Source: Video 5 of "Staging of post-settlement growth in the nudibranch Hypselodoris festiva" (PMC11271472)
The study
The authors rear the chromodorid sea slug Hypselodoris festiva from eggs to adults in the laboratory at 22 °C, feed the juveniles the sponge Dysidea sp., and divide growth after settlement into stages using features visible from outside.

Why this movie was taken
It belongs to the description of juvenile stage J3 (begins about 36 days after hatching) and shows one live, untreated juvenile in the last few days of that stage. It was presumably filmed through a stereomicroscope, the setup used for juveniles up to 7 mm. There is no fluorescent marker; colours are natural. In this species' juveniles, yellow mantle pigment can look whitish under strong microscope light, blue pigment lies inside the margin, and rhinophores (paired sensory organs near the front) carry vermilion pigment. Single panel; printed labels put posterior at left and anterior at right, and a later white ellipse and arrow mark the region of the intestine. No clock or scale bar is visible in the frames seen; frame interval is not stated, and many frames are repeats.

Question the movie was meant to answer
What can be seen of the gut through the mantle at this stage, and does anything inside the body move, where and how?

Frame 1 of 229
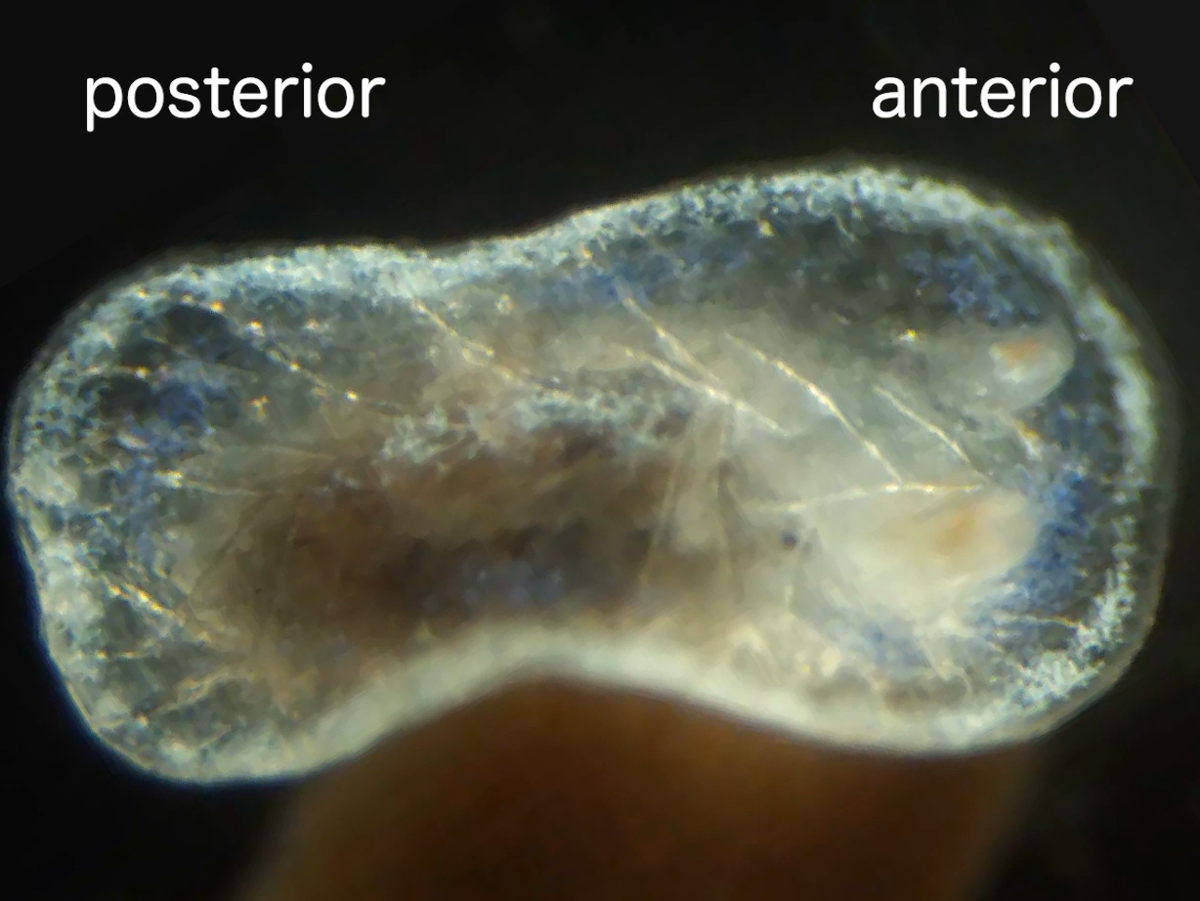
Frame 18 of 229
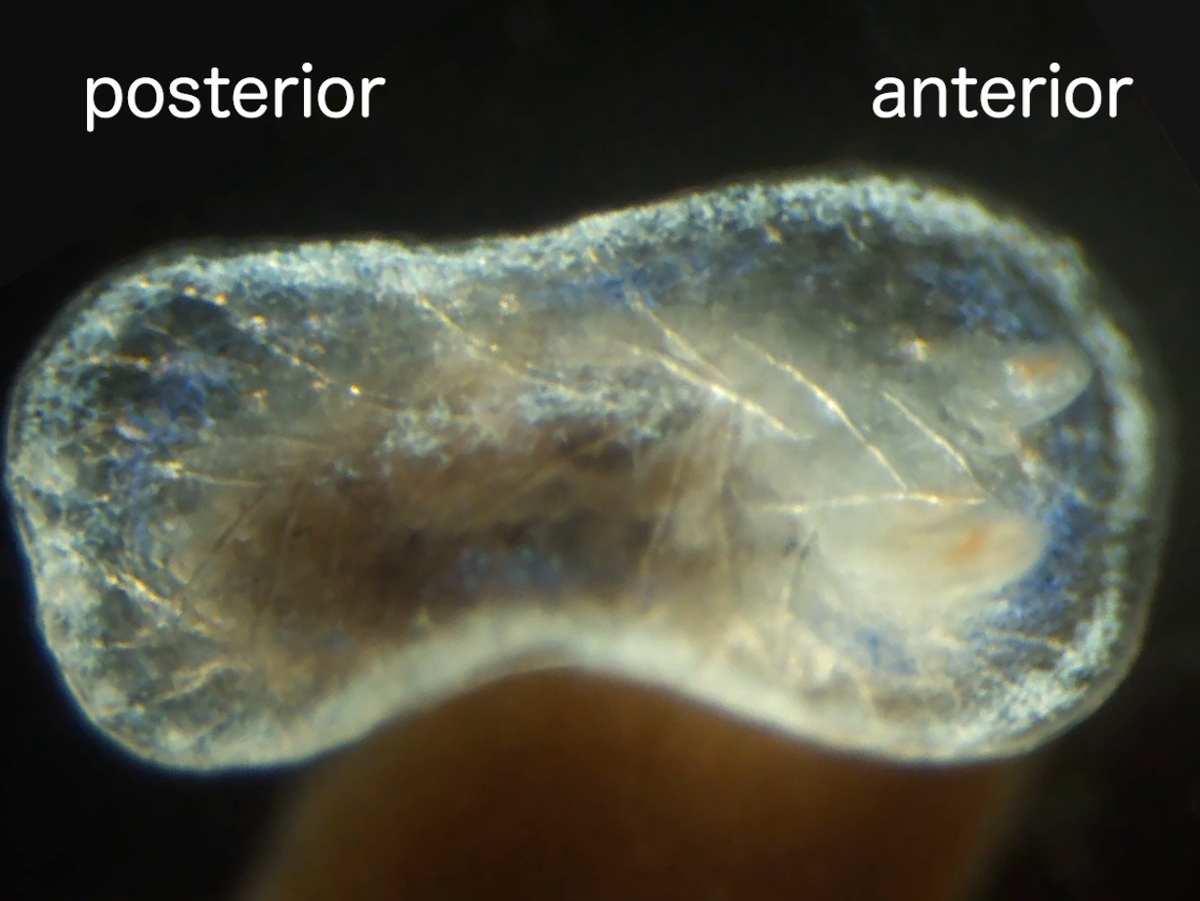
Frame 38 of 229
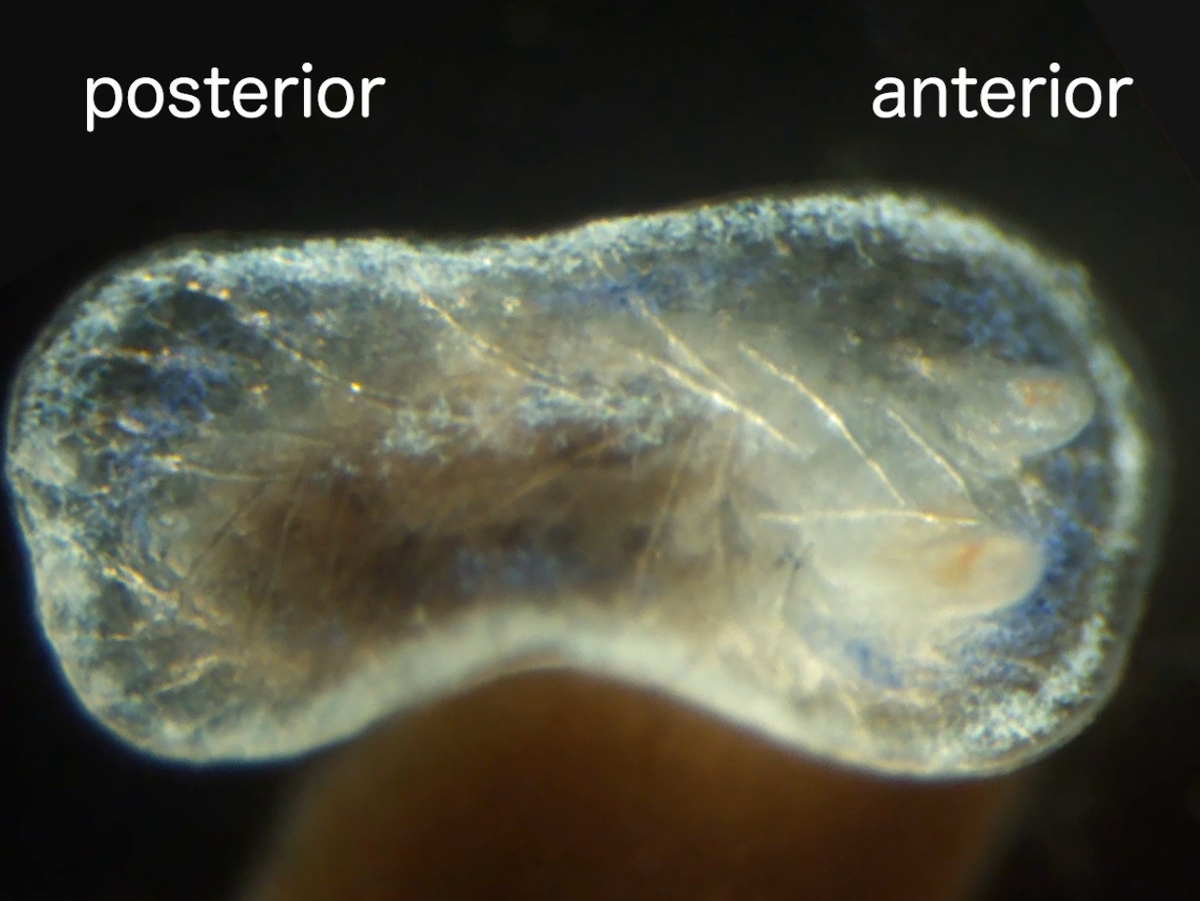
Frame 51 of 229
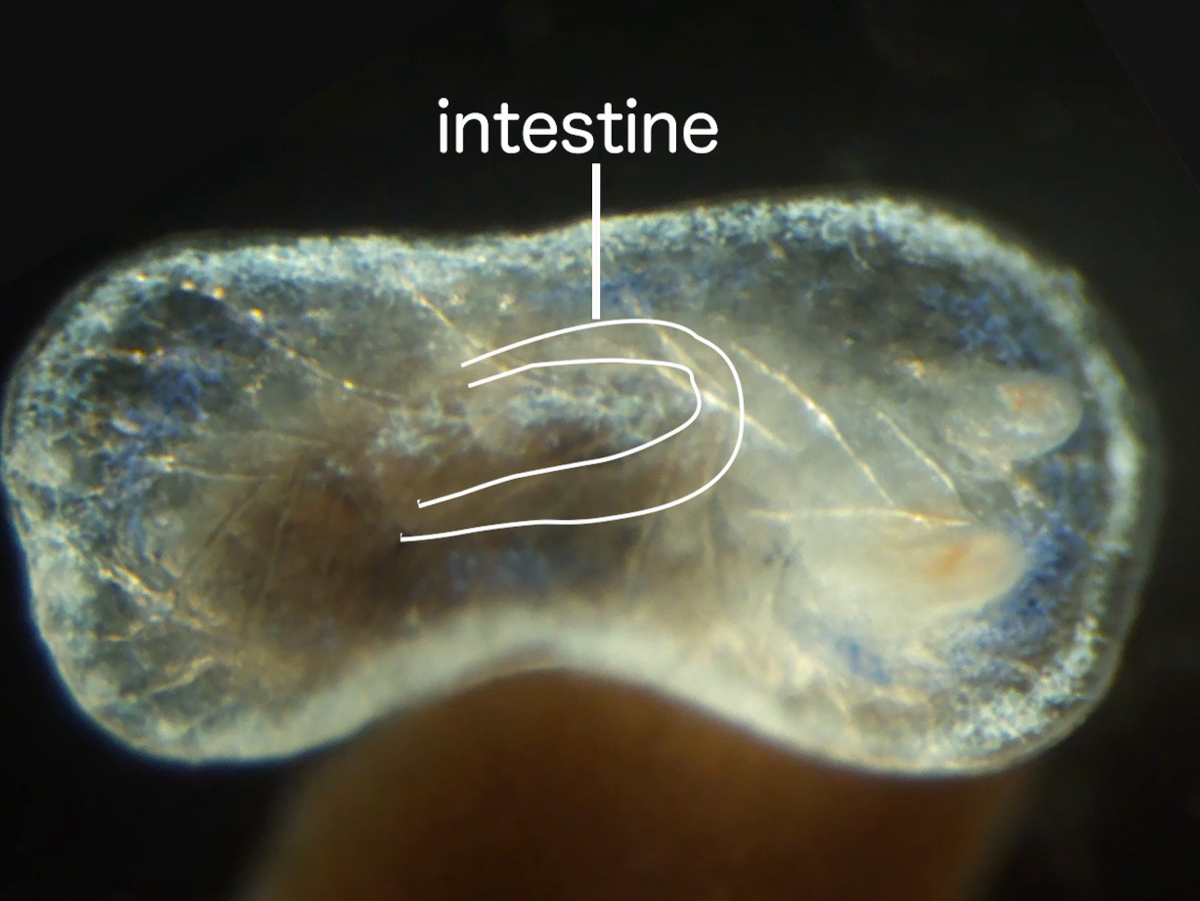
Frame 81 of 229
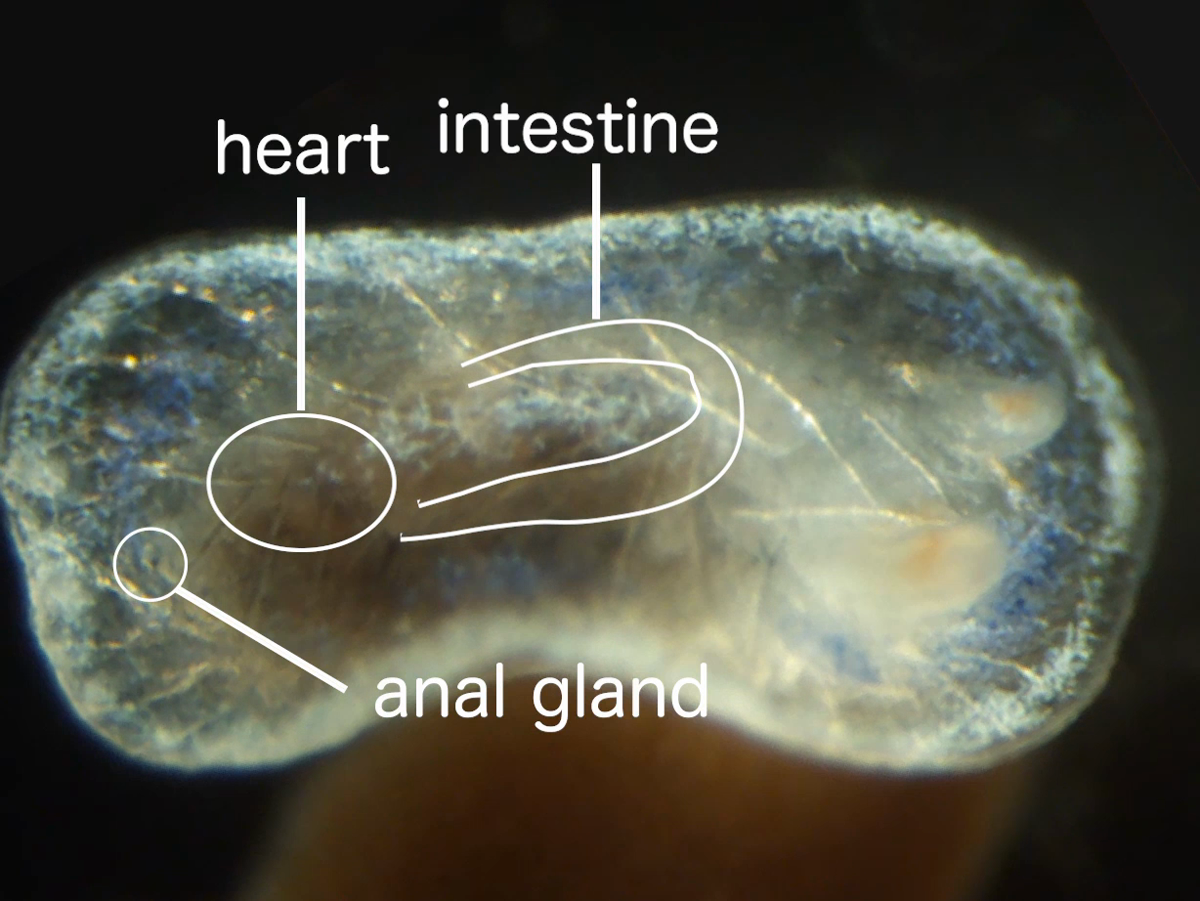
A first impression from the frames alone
Slender beaded rods in the juvenile mantle could be spicules in a chromodorid. Seen: straight, bright rods slant across the head and rear mantle, carry point-like glints along their length, and keep their shape as the skin slides and the trunk narrows. Established: many dorids have calcareous mantle spicules, whereas chromodorids rely strongly on chemical defence and are generally described as having reduced spicules. Inference: if mineral, these could be an early skeleton that is lost or diluted later in growth. Muscle strands, nerves or connective-tissue fibres with attached refractile granules remain possible.

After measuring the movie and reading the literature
Young sea slug's skin rods are known spicules
The bright beaded rods in the skin of this one young sea slug are real, and they match the juvenile skeletal needles (spicules) that the same paper already describes, maps in a diagram and reports as no longer visible from above later in growth; the movie itself does not test whether they are mineral.

What cannot be shown comes first. Whether the rods are mineral needs polarised light, acid, or mineral and muscle stains. None can be run on this movie, and I found none reported for this species in the passages read. The identification rests on the authors' naming and on layout.

Many dorid sea slugs stiffen their skin with needle-like spicules. The first reader noticed slender bright rods in the mantle of a young Hypselodoris festiva and asked whether they are spicules. The rods are there, in 4 of 4 frames inspected across the movie, in one animal. All 3 head rods measured in the first frame stand on average 17 to 27 grey levels above the neighbouring skin and carry glints. Only about 69 of the 229 frames are distinct.

Do they keep their shape? Cleanly in 1 of 3: rod B varies in length by 0.75%. The glinting part of rod C varies by 1.3%, and rod A could not be tracked reliably. Against stiffness, the bend within B and C changed by about 6 and 8 degrees, and several distances between separate structures were as steady as the rods. Rod A is visibly curved. The movie alone therefore does not exclude muscle or fibres.

Similar rods are clear in 3 of 5 other movies, one J2 and two J4. They are not seen at metamorphosis, at low magnification, and not clearly in the small oblique J1 movie, where they should exist.

The source paper answers the question. It defines stage J1 by spicule formation, describes three layers, labels spicules at J2 in Figure 5B, and maps them in Supplementary Figure S4, 'Juvenile spicules of H. festiva'. The slanting head rods and fanned rear rods resemble that map by eye. Figure 4B shows similar unlabelled rods at J3. The later decline is also covered: harder to see in late J5, not visible from above at J6. Whether they dissolve, stop growing or are hidden is not stated there.

Among other papers opened, the nearest shows that body-wall spicules of another dorid are amorphous calcium carbonate and phosphate, so lack of birefringence would not by itself refute spicules (inference). It cites a 2013 paper on ontogenetic spicule changes in chromodorids, of which I saw only the title.

Verdict: a correct observation and, at about 95%, a correct guess, already reported by the authors. Nothing new remains except the untested question of loss versus masking, which this movie cannot address.

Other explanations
Muscle strands: about 2%. Contraction should shorten them; rod B stayed within 2.6% peak to peak, but C varied by 6.7% and A by 8.3%, and the bend angles changed, so the movie alone does not exclude muscle. The free overlapping ends and rim knobs in the authors' map argue against it.
Nerves or connective-tissue fibres with attached granules: about 2%. No gross buckling was seen by eye in the frames viewed, but small bend changes were measured. The authors' labels and map argue against; stain or acid would settle it and was not available.
Swallowed or adhering sponge spicules: under 1%. The rods are regularly arranged in several animals and stages; that Dysidea lacks its own mineral spicules is established knowledge, not checked here.
Compression or sharpening artefact: under 1%. The rods move with the tissue across 69 distinct images and recur in 3 of 5 other movies and several still figures.
On the proposed refutation: if the mineral is amorphous, as in Baptodoris, the rods need not be birefringent (inference), so 'not birefringent' alone would not refute spicules.

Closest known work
Nearest opened: PMC11271472 (source, opened). Same species, stages and rods, named spicules, with visibility followed from J1 to J6. It does not label them in Video 5, and no mineral test was found in it. Nothing biological is left as new; only rough length and contrast measurements are added.
PMC13096479 (opened, searched passages): body-wall spicules of the dorid Baptodoris cinnabarina are amorphous calcium carbonate with calcium phosphate; other family, not developmental. Its references list Sanchez-Tocino et al. 2013, 'Ontogenetic changes in the spicule formation and their possible role in chromodorid opistobranchs', and Nikitenko et al. 2021 on Onchidoris muricata ontogeny; titles only, not opened.
PMC12025115 (opened; term search returned no match; abstract seen in search): elemental composition of Onchidoris muricata spicules.

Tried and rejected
Small-template tracking gave CV 5.6% for rod A because the end slid along the rod and the overlay captured points of rod C; larger templates helped B and C but A1 still slipped (minimum score 0.79; A1-A2 varied by 27.9%). Rear landmarks T2 (minimum score 0.19) and S1 (0.59) failed, so T1-T2, T2-P1, T3-T2, S1-P1 and T2-A1 are not used. Trunk width by threshold hit the crop edge and was discarded. Length constancy as evidence for mineral was rejected because five between-structure distances were about as steady and bend angles changed slightly.

